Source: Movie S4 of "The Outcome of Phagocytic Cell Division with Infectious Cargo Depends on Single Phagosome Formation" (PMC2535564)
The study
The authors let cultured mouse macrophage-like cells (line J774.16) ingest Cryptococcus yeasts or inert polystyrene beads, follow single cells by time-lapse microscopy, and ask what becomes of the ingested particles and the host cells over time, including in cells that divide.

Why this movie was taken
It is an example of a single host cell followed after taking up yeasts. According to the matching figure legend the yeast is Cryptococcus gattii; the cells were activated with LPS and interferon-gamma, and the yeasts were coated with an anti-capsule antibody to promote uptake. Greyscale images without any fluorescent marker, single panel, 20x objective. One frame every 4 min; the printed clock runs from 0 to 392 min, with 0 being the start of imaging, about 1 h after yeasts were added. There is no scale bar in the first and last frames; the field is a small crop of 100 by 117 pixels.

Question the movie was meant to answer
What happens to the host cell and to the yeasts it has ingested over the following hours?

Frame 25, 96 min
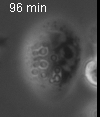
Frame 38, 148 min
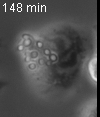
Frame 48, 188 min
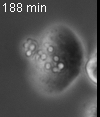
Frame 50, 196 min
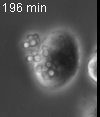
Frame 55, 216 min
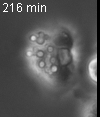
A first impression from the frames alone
One yeast may bud twice in succession inside an activated macrophage. Seen: a small lobe appears at 88 min, persists, and is a distinct body beside the yeast by 132-144 min. At 172-176 min the same yeast becomes pear-shaped toward that body, and by 180-188 min another small body lies between them. A compact trio is still there at about 252-260 min. Inference: these are two successive buds about 84-92 min apart from nearly the same site. Cryptococcus is known to rebud at one pole. This would give a budding interval for one cell inside a host primed to kill it, which is stronger evidence than a rising count. Rotation and focal height remain alternatives.

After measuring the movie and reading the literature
One yeast buds repeatedly while its host divides
In this movie one fungal cell taken up by an immune cell appears to form a bud about every 90 minutes on the same side, which matches how this yeast is already known to multiply, although before the second bud the authors say the yeasts were leaving the host.

The first reader proposed that one Cryptococcus yeast budded twice, about 84-92 min apart, from nearly the same place. In this single yeast (n = 1) the pixels support it. What could not be tested comes first: there is no wall marker or z-stack, growth of the first bud is within resolution, and the shape measure also rises when yeasts merely touch.

The larger yeast of the lower pair shows no lobe by eye up to 84 min. A lobe is clear at 88-96 min. A small-ring score on that side is 17-24 then, against 0.4-12.9 in eight earlier frames and at most 3.6 on the mirror side; two early values, at 72 and 80 min, are already raised. An older ring nearby is a different yeast. The lobe is unclear at 100-124 min, then a separate body about 7 px away.

The second event changes the mother's own shape. Elongation is 1.05-1.14 at 144-172 min, then 1.19-1.40 at 176-188 min, while its companion stays at 1.05-1.19. The bulge points within 15-30 degrees of the first bud, and a small body then lies between. That body touches both, so the first bud could be its parent. I followed the mother through host mitosis; the bright yeast beside the nucleus at 252-260 min is another cell. A third swelling rises from 1.10 to 1.47 between 260 and 280 min; of 12 trackable bodies only the mother rises steadily. Intervals are roughly 84-104 and 88-96 min.

The interpretation needs a limit. Figure 5B puts the authors' extrusion arrow at 144 min, before the second bud, and the bright rim around the mother fades by about 156 min. The mother still overlies the host in projection. Only the first bud is securely intracellular. Activation is a stated method; killing was not measured. None of the three other movies shows successive budding, and none was a fair test; S3 shows one bud.

The biology is ordinary. Free C. neoformans mothers bud every 1.3 +/- 0.3 h from the same region. Individual C. gattii in macrophages are reported to divide two or more times, and budding before and after extrusion is reported in human monocytes. The source paper names intracellular replication without interval or site in what I read. What remains is one single-cell timing. The observation is sound, the inside-the-host inference partly supported, the finding already known.

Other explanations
1) Pre-existing neighbours roll into view (about 10%). For: yeasts move, focus wanders, B1's angle drifts 30 deg, the ring score is already partly raised at 72 and 80 min. Against: not seen by eye before 88 min; the older ring is accounted for; M itself swells in events two and three.
2) Optical merging of touching bodies makes the pear shape (about 15% for B2, less for the third). For: many touching bodies score well above 1.3 in the same test; M's values at 248 and 284 min (2.29, 2.25) are such merging; M-B1 distance dips to 6.2 px at 180 min. In 140-172 min another yeast, at about (39,44), also rises from 1.14 to 1.3-1.9, so a rise alone is not proof; it may be budding or merging. Against: M's second rise persists at 176-188 min with M-B1 mostly 6.8-6.9 px, and the third climbs over five frames.
3) B2 is a bud of B1, not of M (about 15%). For: B2 lies between them and B1 extends toward M at 180-188 min. Against: the swelling is on M's contour at 172-176 min, before B2 is separate.
4) Buds two and three form outside the host (about 50%). This leaves the budding intact but removes the 'inside a primed host' reading. For: authors' arrow at 144 min. Against: M lies within the host outline in projection and the yeasts stay with one daughter.

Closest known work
Nearest: PMC7957021 (opened): phase time-lapse of free C. neoformans; mothers bud every 1.3 +/- 0.3 h, successive daughters always from the same region, called a consensus (11 budding events). Same: repeated same-region budding and interval. Differs: species, broth, no host.
PMC4208095 (opened): individual C. gattii tracked inside phagocytes; outbreak-strain cells more often divide two or more times, the non-outbreak strain more often once. Same: repeated divisions of tracked intracellular C. gattii. Differs: strains and activation; no per-cell interval or site in the passages read.
PMC2670303 (opened): H99 in human monocytes, budding every 2-3 h, continuing after extrusion. Same imaging approach. Differs: species, host, slower interval.
PMC2920849 (opened by keyword only): returned only a reference list.
Found by search, not opened: PMC11050866, PMC6620289, PMC7824483, PMC6298761.
Left as new: only the timing of one C. gattii NIH 198 mother across its host's mitosis (n = 1).

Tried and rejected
Automatic ring fitting failed in focus-inverted frames (a check stopped at frame 33); a second run stopped at frame 62, where S was not seeded; only B1-related values before the stop are used. Area traces of the small bodies were dropped (2-3 px radii change with focus). A first control of elongation in other yeasts used whole-pixel centres and was noisy, giving M itself 1.48 at 156 min, so it was repeated with sub-pixel centres, where M reproduces a check. That control also showed the measure is not specific when yeasts touch. Elongation at 248 and 284 min was rejected as merging. The bright yeast by the nucleus at 252-260 min was rejected as M. No count of the whole pile was attempted.

